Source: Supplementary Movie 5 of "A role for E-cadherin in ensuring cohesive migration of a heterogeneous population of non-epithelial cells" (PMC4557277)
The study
The authors study how a mixed population of cells, the epithelial principal midgut cells (PMECs) and the mesenchymal interstitial cell precursors (ICPs), migrates in the posterior midgut of living Drosophila embryos, and test whether the adhesion molecule E-cadherin plays a part.

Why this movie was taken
It is an example of the movies used to track nuclei in embryos mutant for shotgun (shg), the gene encoding E-cadherin; a wild-type movie is the comparison. The allele is a strong one, written shgG315 in the caption but shgG317 in the text. Posterior midgut nuclei are labelled with StingerGFP (white on black). In the analysis, cell types were told apart by nuclear diameter: PMECs below 3.5 µm, ICPs above 5.5 µm. Single panel, two-photon microscopy, projection of 2 z-slices of 1.5 µm. Filming begins at the initiation of germband retraction, with frames stated as 2 min apart; the file has 11 frames. No clock or scale bar is seen in the frames supplied.

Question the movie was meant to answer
How do the small and large midgut nuclei move, in speed, direction and relation to their neighbours, when E-cadherin function is reduced?

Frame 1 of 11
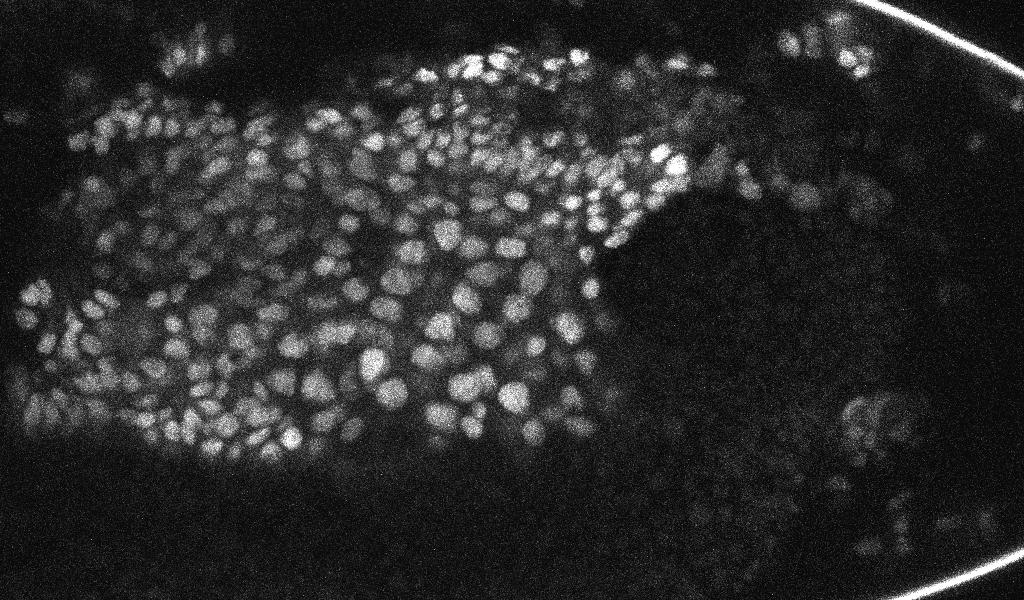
The posterior midgut primordium is a mixed migrating population: PMECs, which will form the gut epithelium, and the larger-nucleated ICPs. From other work, these cells arise from a posterior endodermal epithelium by EMT, after which E-cadherin stays expressed but delocalised. In wild type, PMECs then migrate on the outside against the mesoderm, with ICPs and a third type, the adult midgut precursors, sandwiched between them (PMC8167899). E-cadherin could hold these cells together, let them grip one another for traction, or sort them. Reducing zygotic shg tests this, although maternal protein may soften the defect. StingerGFP reports nuclei only, so contacts, protrusions and E-cadherin itself must be inferred.

At the onset of germband retraction, the primordium is still a populous mass despite the mutation. Small nuclei, probably PMECs, crowd along its flanks and form a tight cluster, some elongated, along part of the border with an unlabelled area that is probably yolk. Larger, rounder nuclei, likely ICPs, lie more widely spaced in the interior and near that border, broadly the wild-type layout. Some small nuclei lie among them; these could be PMECs or adult midgut precursors. Clear scattering is not evident, and one frame cannot reveal speed, direction or neighbour exchange. In a thin projection, nuclei cut off-centre can also pass for small ones.

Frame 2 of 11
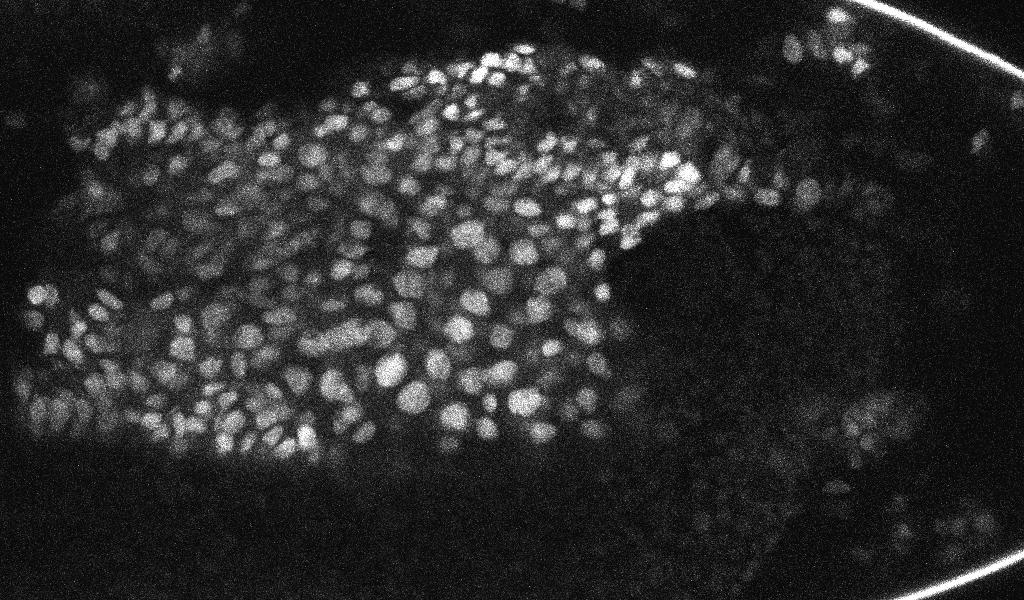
The posterior midgut primordium is advancing as a cohesive mass toward the presumed yolk, with large and small nuclei travelling together. Large nuclei, probably ICPs, shift by about a third to two-thirds of their own diameter, typically a little under half. Small nuclei along the yolk border and most of the clustered group move similarly, so neither population obviously outruns the other.

Nuclei at the end far from the yolk move less than half as far. That gradient, with the eggshell nearly fixed, argues against simple whole-embryo drift and suggests that the tissue is lengthening or being pulled. Active crawling on visceral mesoderm and passive transport by germband retraction could both contribute; one step cannot separate them.

Most interior nuclei keep recognisable neighbours, although one large pair closes together and another separates slightly. Coordinated movement therefore persists over this interval despite the shg mutation, perhaps aided by maternal E-cadherin, other adhesion molecules or confinement. Whether neighbours loosen more than in wild type remains open.

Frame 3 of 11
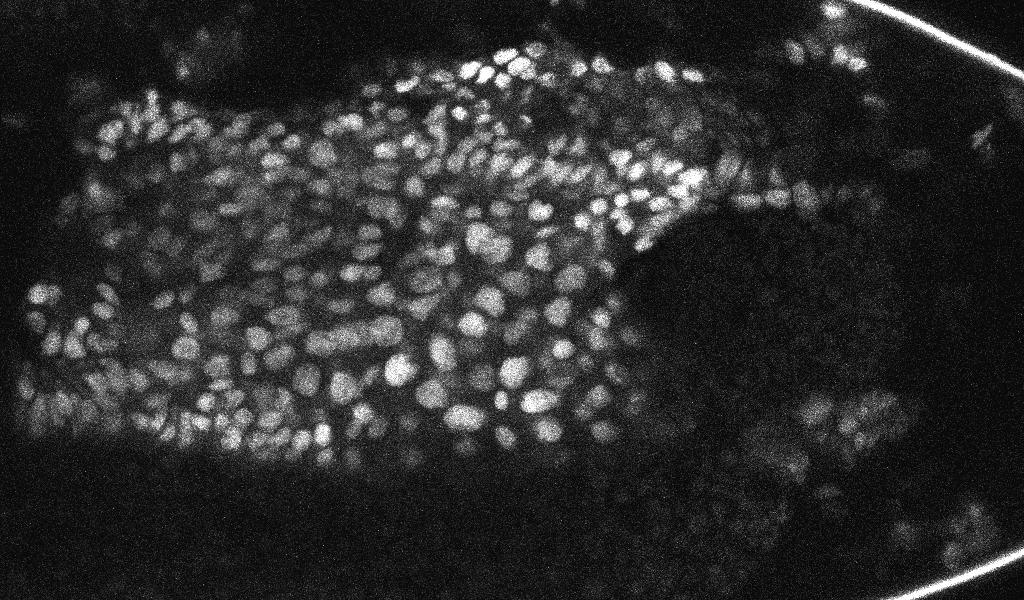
The posterior midgut keeps advancing toward the presumed yolk as one mixed, deforming tissue. Most large nuclei in the front half, the likely ICPs, move a third to three-quarters of a diameter. Nuclei at the far end look almost still, but the whole embryo, eggshell included, slips backward slightly here; relative to the shell they advance about a fifth of a diameter, well under half the front's pace. The gradient therefore persists for a second interval, strengthening the idea that the mass is stretching. Small nuclei at the yolk corner, probably PMECs, keep pace, but those strung out ahead of them along the yolk move less, so they may be crawling independently or belong to another tissue.

Large neighbours do not move identically: one shifts partly sideways, others differ about twofold in step length, and two adjacent nuclei now overlap. This suggests some slippage within the flow, yet most local arrangements survive, with no breakup. Residual maternal E-cadherin, other adhesion or confinement could maintain this cohesion. Apparent approach may also reflect depth shifts in the thin projection, and wild type is needed to call the slippage abnormal.

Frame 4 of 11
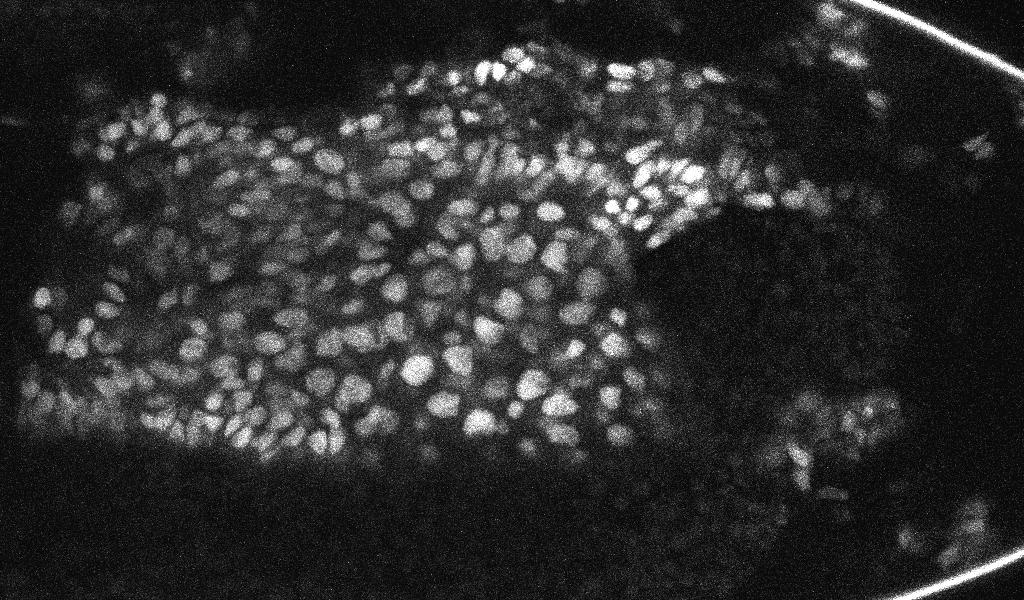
The mixed posterior midgut mass keeps flowing toward the presumed yolk. Large interior nuclei, the probable ICPs, advance about half to three-quarters of a diameter, and the border cells advance with them. Far-end nuclei cover only about a third of that distance with the eggshell fixed, and some nuclei along the upper flank cover less than half of it. The slow zone therefore includes part of the margin, suggesting that the interior shears past cells held back there, perhaps by grip on visceral mesoderm. The lower flank, however, keeps up with the interior, so holding back is not general at the margin.

The overlapping large pair now lies side by side because the leading nucleus moved nearly twice as far, so the earlier overlap was transient. A small nucleus between two large ones travels with both, showing that mixed neighbours can stay together. Several large nuclei also become wedge-shaped, probably squeezed by surrounding cells, although a changed optical section could contribute.

Local rearrangement thus continues within a cohesive flow despite reduced zygotic E-cadherin. Whether it exceeds wild-type rearrangement remains open.

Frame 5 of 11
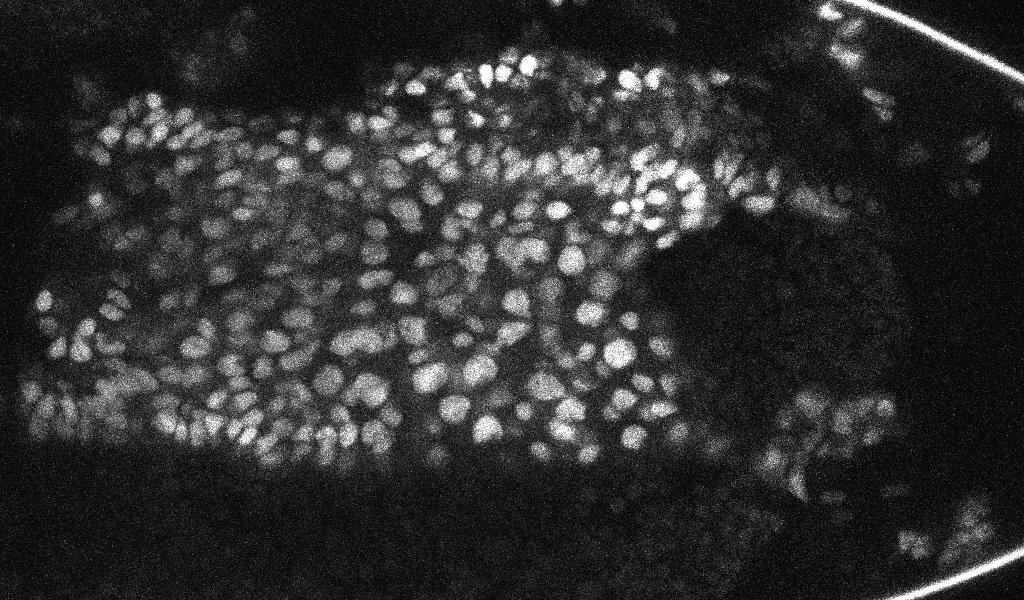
The posterior midgut keeps extending toward the presumed yolk while its interior cells rearrange within the flow. The embryo and its eggshell slip backward a little in this interval, which makes the far end look almost still. Relative to the shell, far-end nuclei advance about a fifth of a diameter and most large front nuclei, probably ICPs, about half, so the flow has not slackened and the tissue is still stretching.

Step lengths differ even between close neighbours. One large nucleus, now elongated, covers more than twice the distance of the one ahead and draws almost level, sideways, with it. A pair near the small-nucleus cluster closes until its nuclei touch or overlap, while another pair separates. This looks like local slippage, perhaps with cells squeezing past one another, although depth shifts could contribute to the overlap.

At the advancing yolk border, small nuclei, probably PMECs, move forward with the large ones behind them. Some look newly distinct, possibly only because they entered the optical section. The front shows no obvious breakaway cells, so reduced zygotic E-cadherin still permits collective advance.

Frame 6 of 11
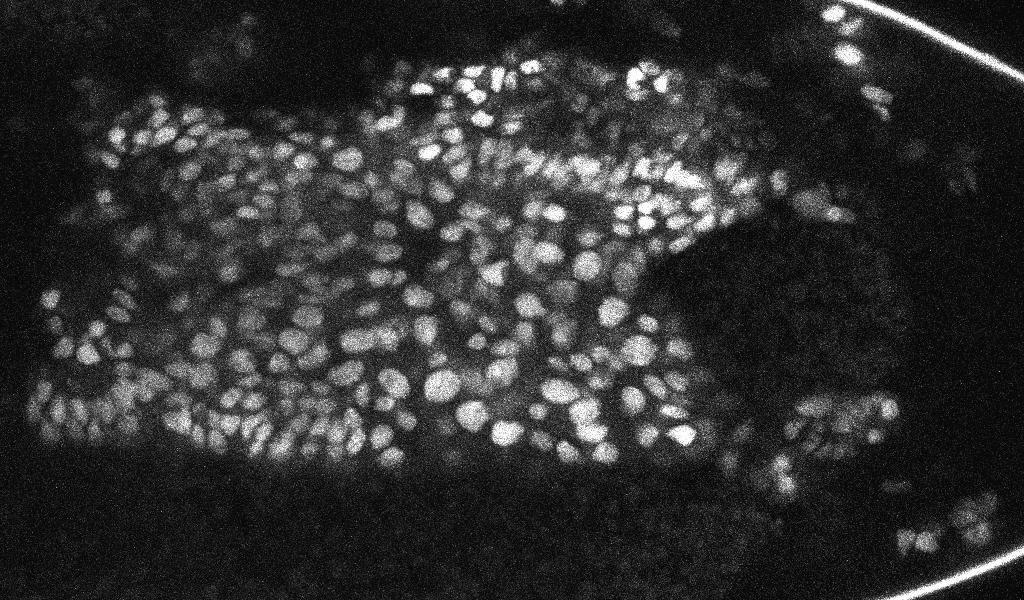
The posterior midgut mass keeps advancing on the presumed yolk, and its rear is speeding up. Large interior nuclei, the likely ICPs, move about a third to two-thirds of a diameter, typically half. Far-end nuclei now shift by nearly a third of a diameter, more than half the interior pace, while the eggshell stays fixed. The tissue is therefore still stretching, but less steeply, because the slow zone is being drawn along, either pulled by cells ahead or carried by germband retraction.

Along the lower flank, one large nucleus goes about twice as far as the neighbour it touches, passing from slightly behind it to slightly ahead without separating. Its cell probably slid along an existing contact, although nuclear repositioning inside the cell could contribute. The touching pair near the small-nucleus cluster instead travels together.

Small border nuclei, probably PMECs, advance about as far as the large ones. Reduced zygotic E-cadherin thus still permits coherent flow with local slippage; no cells visibly break away.

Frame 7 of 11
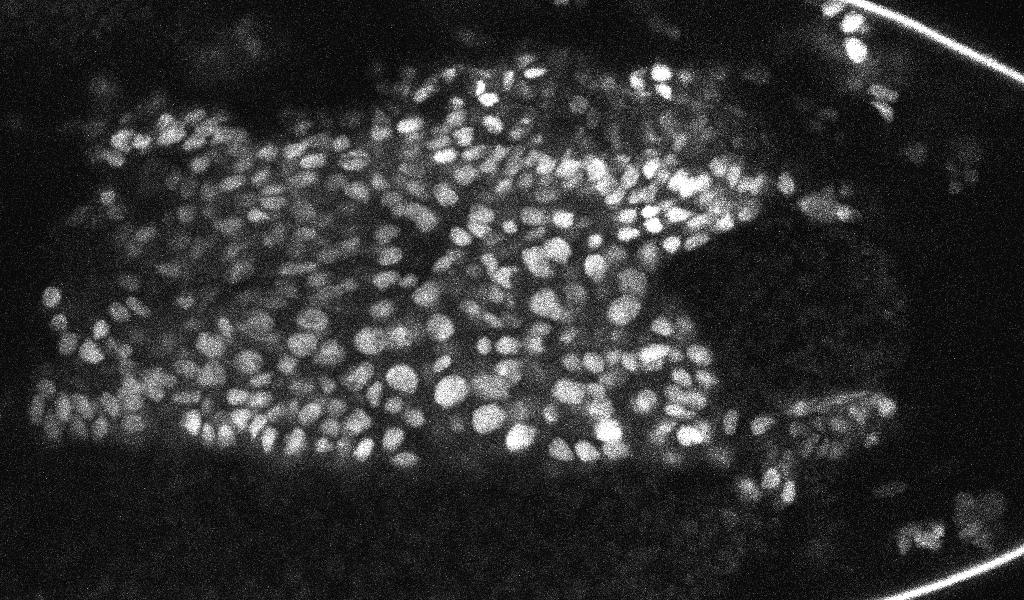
The posterior midgut still advances on the presumed yolk at nearly its earlier pace. The embryo and eggshell slip back slightly, so the flow looks slower than it is; allowing for that, most large interior nuclei, the probable ICPs, move a little under half a diameter. Nuclei at the far end advance about a quarter of a diameter, roughly half the interior pace, so the rear has not stopped and stretching continues.

Movement stays uneven locally: one lower-flank nucleus goes about twice as far as the large neighbour behind it and opens a small gap, while two large nuclei beside the yolk close until they touch. The lower-flank pair that had slid past each other now travels together, so that slippage was brief.

Small nuclei at the yolk edge, probably PMECs, appear to outpace the cluster just behind them, suggesting that small cells do not share one speed. More small nuclei now appear at the lower front; these may have moved up or entered the thin section, so they are not firm evidence of sorting or breakaway.

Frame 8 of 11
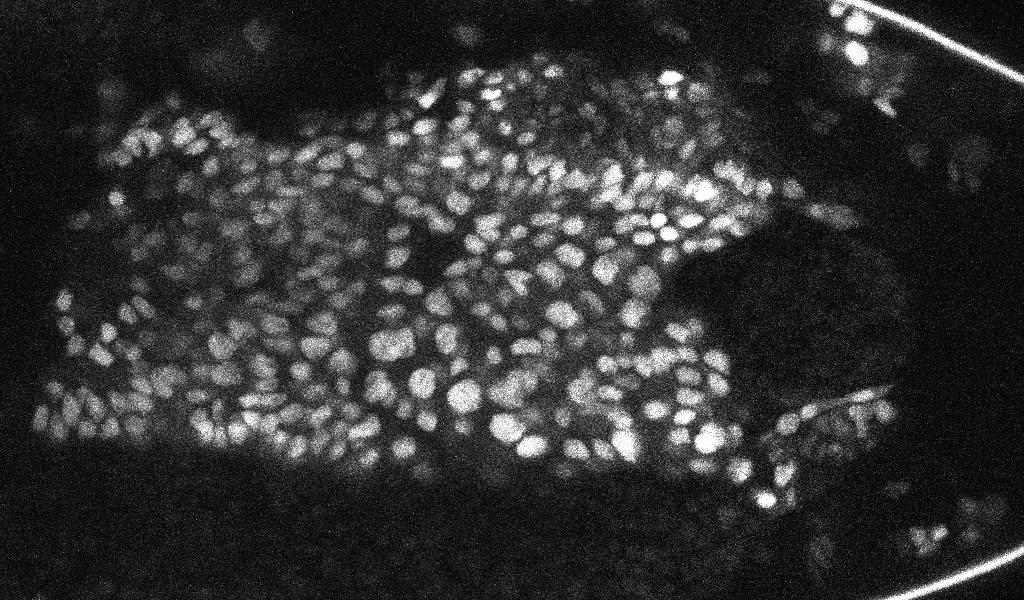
The posterior midgut holds its pace, and its rear moves steadily with it. Most large interior nuclei, the probable ICPs, advance about a quarter to over half a diameter, while far-end nuclei shift by nearly a third, about two-thirds of the interior pace, with the eggshell fixed. The front-to-rear difference is therefore shrinking, consistent with germband retraction carrying, or the front pulling, the rear along.

At the front, small nuclei on both sides of the yolk indentation, probably PMECs, advance about one and a half times as far as the two large nuclei facing it. The flanks may be flowing around the yolk while it impedes cells in the middle; this could be geometry rather than faster PMEC crawling.

Large neighbours keep adjusting: two lower-flank nuclei close until they touch, while a touching interior pair separates by moving slightly sideways but stays adjacent. Contacts thus appear transient within a coherent flow, although nuclei cannot show whether membranes separated, and the shg mutation still produces no obvious scattering.

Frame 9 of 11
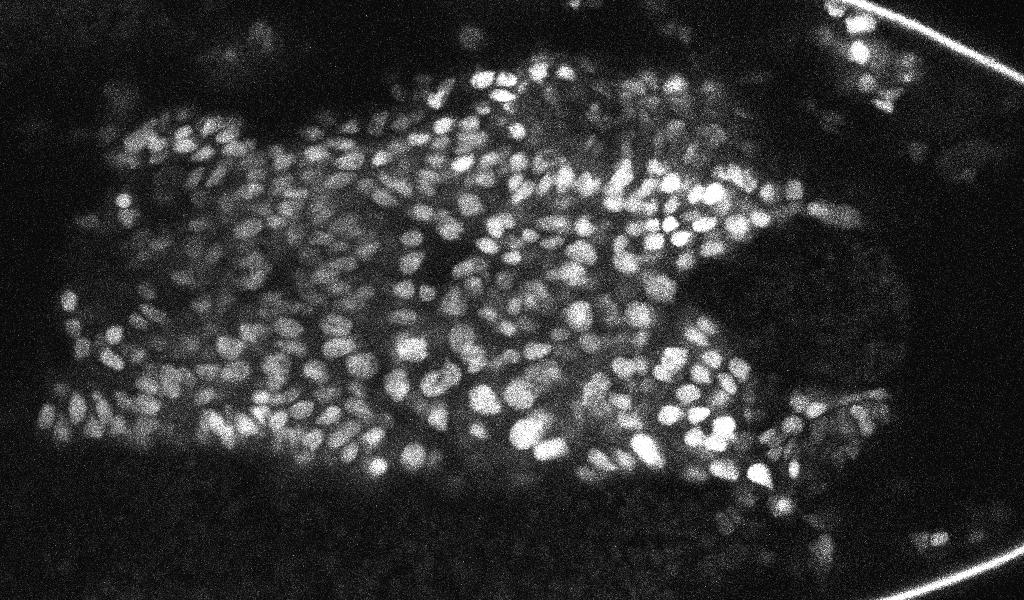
The posterior midgut keeps extending around the presumed yolk, but the fastest flow is now along the lower flank rather than at the front. Large nuclei there, the probable ICPs, advance about three-fifths of a diameter, nearly twice the distance covered by small nuclei, probably PMECs, at the upper yolk corner. The small-cell lead seen last interval was therefore not a stable property of PMECs; position and local resistance may matter more. Far-end nuclei cover about half the fast interior distance, so stretching continues. At the lower front, the mass has nearly reached a separate labelled group beside the yolk.

Of the two large nuclei facing the yolk, one advances only about half as far as the other, so they shear along the flow while staying equally far apart. Behind them, a trailing large nucleus outpaces its neighbour and draws nearly alongside. The touching lower-flank pair, by contrast, travels together. Several lower-flank nuclei look more elongated, perhaps squeezed by crowding or shear, although the optical section may contribute. Contacts still slip unevenly without visible scattering in the shg mutant.

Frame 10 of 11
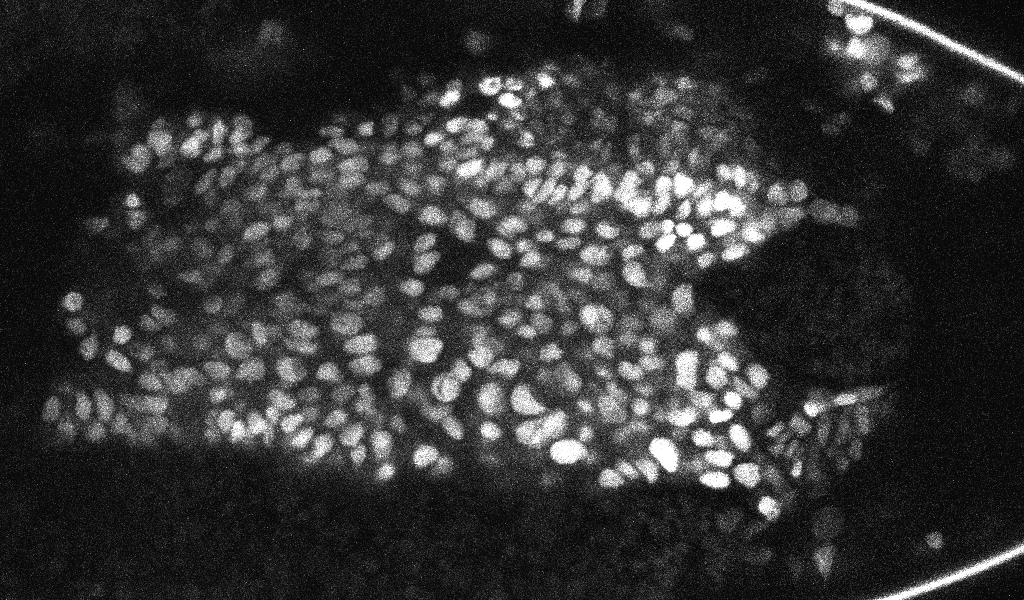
The posterior midgut keeps pressing around the presumed yolk, but a patch of its interior drops out of the flow. Just inside the lower flank, a row of large nuclei, probably ICPs, moves only about a quarter of a diameter or less, while large nuclei above and below advance roughly half to two-thirds. One of the laggards turns crescent-shaped as a dimmer neighbour that overlapped it pulls ahead, as if its cell were pressed or sheared by faster ones, though a changed optical section could contribute.

At the yolk, the two large nuclei facing it now travel together, each by about three-quarters of a diameter, so their unequal movement was brief. The upper one narrows along the border and shifts sideways as well as forward, consistent with deflection around the yolk; the lower one dims, probably leaving focus. Small upper-corner nuclei, probably PMECs, now nearly match the lower flank's faster nuclei, so their earlier lag was temporary. The far end advances about a third of a diameter, well over half the front's pace, so stretching continues but more gently. Flow in the shg mutant is locally uneven yet cohesive, without obvious breakaway cells.

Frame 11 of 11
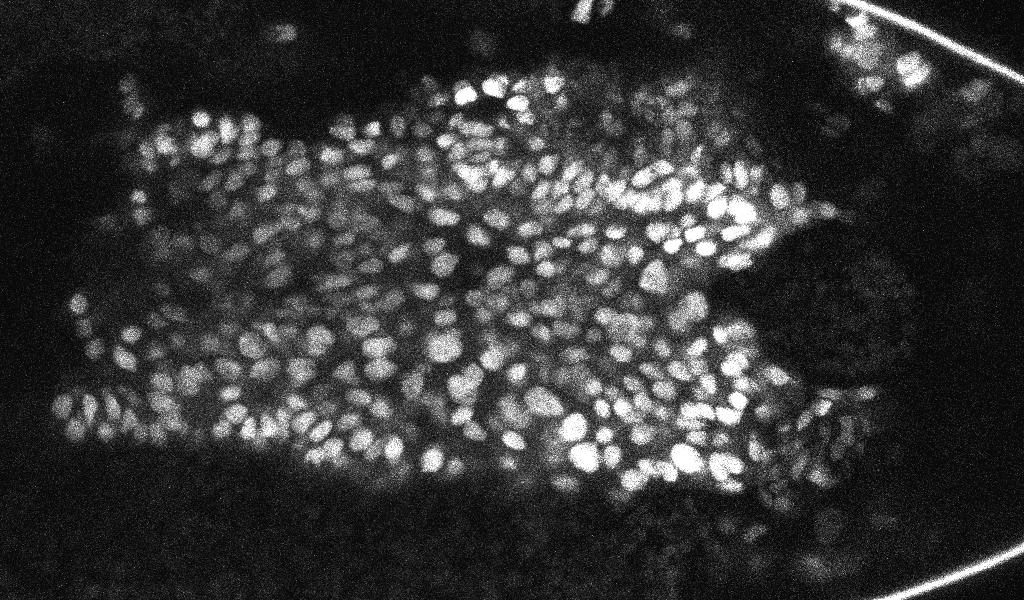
The stalled interior patch rejoins the flow as the posterior midgut continues around the presumed yolk. The crescent-shaped large nucleus, probably an ICP, advances over half a diameter and becomes broader and wedge-shaped. Its earlier deformation and arrest were therefore transient, though a shifted optical section may contribute.

Along the lower flank, three small nuclei and the large one beside them advance almost equally and keep their arrangement, so mixed neighbours can travel as a unit. Just behind, another large nucleus outpaces its leader and draws nearly alongside. Small nuclei at the upper yolk corner, probably PMECs, advance about half as far, again tying speed to position rather than clearly to cell type. Far-end nuclei advance about a third of a diameter, roughly half the front's pace.

At the yolk, the upper large nucleus moves forward by over a third of a diameter and sideways by about a quarter, while the trailing one goes farther and catches up, consistent with impeded cells piling up there. Several lower-front nuclei dim, probably leaving focus. The shg mutant primordium ends cohesive but locally uneven; whether that is abnormal needs wild type.

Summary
The posterior midgut primordium is a mixed population of PMECs, future gut epithelium, and ICPs, which StingerGFP reveals only as nuclei. Over about 20 min from the onset of germband retraction, it flowed as one cohesive, stretching mass toward and around the presumed yolk. Large interior nuclei, probably ICPs, typically advanced about half a diameter per 2 min (mostly a third to two-thirds), and the front at the yolk moved about five diameters in all. Far-end nuclei moved less, but sped up gradually from about a fifth to a third of a diameter per interval, so the stretching eased.

The embryo itself slipped backward slightly in several intervals (frames 3, 5 and 7), which made the rear look still and the flow look slower; relative to the eggshell the flow never stopped. By 16 min (frame 9), small nuclei crowded the yolk's lower border, and the mass had nearly reached a separate labelled group beyond it. An interior patch stalled at 18 min and rejoined the flow by 20 min. Large neighbours overlapped, slid past one another or travelled together, without obvious breakaway. Active crawling on visceral mesoderm and carriage by germband retraction could both drive this; the movie does not separate them.

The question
The movie answers partly. In this shg mutant, large and small nuclei move in broadly the same direction, toward the yolk. Beside each other, large nuclei run ahead of small ones by less than a tenth of a step on average, so position matters far more than size: small nuclei lead at the front in frame 8, lower-flank large nuclei in frame 9. Neighbour relations are mostly kept, with local slippage (frames 4–6 and 9–11), and mixed groups can travel together (frames 4 and 11).

The single wild-type movie shows similar step lengths and a similar front-to-rear gradient, but small nuclei there match their neighbours' motion more closely: the typical mismatch is about a quarter smaller. This fits looser coordination when E-cadherin is reduced, but one embryo of each, cut at different depths and with few large nuclei visible in the wild type, cannot establish it. Identity by apparent size is uncertain in a thin projection, some small interior nuclei may be adult midgut precursors, maternal E-cadherin may remain, and without a visible scale speeds are only relative.

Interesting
First, a nucleus-poor gap within the mass is already present in frame 1, persists to frame 11 and travels with the flow for between three and four large-nucleus diameters. It could be yolk, an unlabelled cell, or a space opened by weak adhesion. I am fairly sure it persists, unsure what it is. Membrane labelling and deeper stacks, in mutant and wild type, would test this.

Second, small nuclei become more numerous among and ahead of the large ones at the lower front (frames 6–11), although the number of large nuclei in the whole field hardly changes, which gives no support to widespread ICP division. PMECs may be moving in to enclose the yolk, but a shifting section is equally plausible. Confidence is low; full-depth tracking with cell-type markers would distinguish these.

Third, the rear nearly doubles its speed while the front keeps roughly the same pace, and one interior patch stalls briefly. The rear's acceleration would fit germband retraction getting under way, or a pull from the front; the stall suggests local resistance. I am moderately sure of the movements, but not their cause. Faster imaging with a visceral mesoderm marker, plus laser cuts between front and rear, could separate pulling from passive carriage.

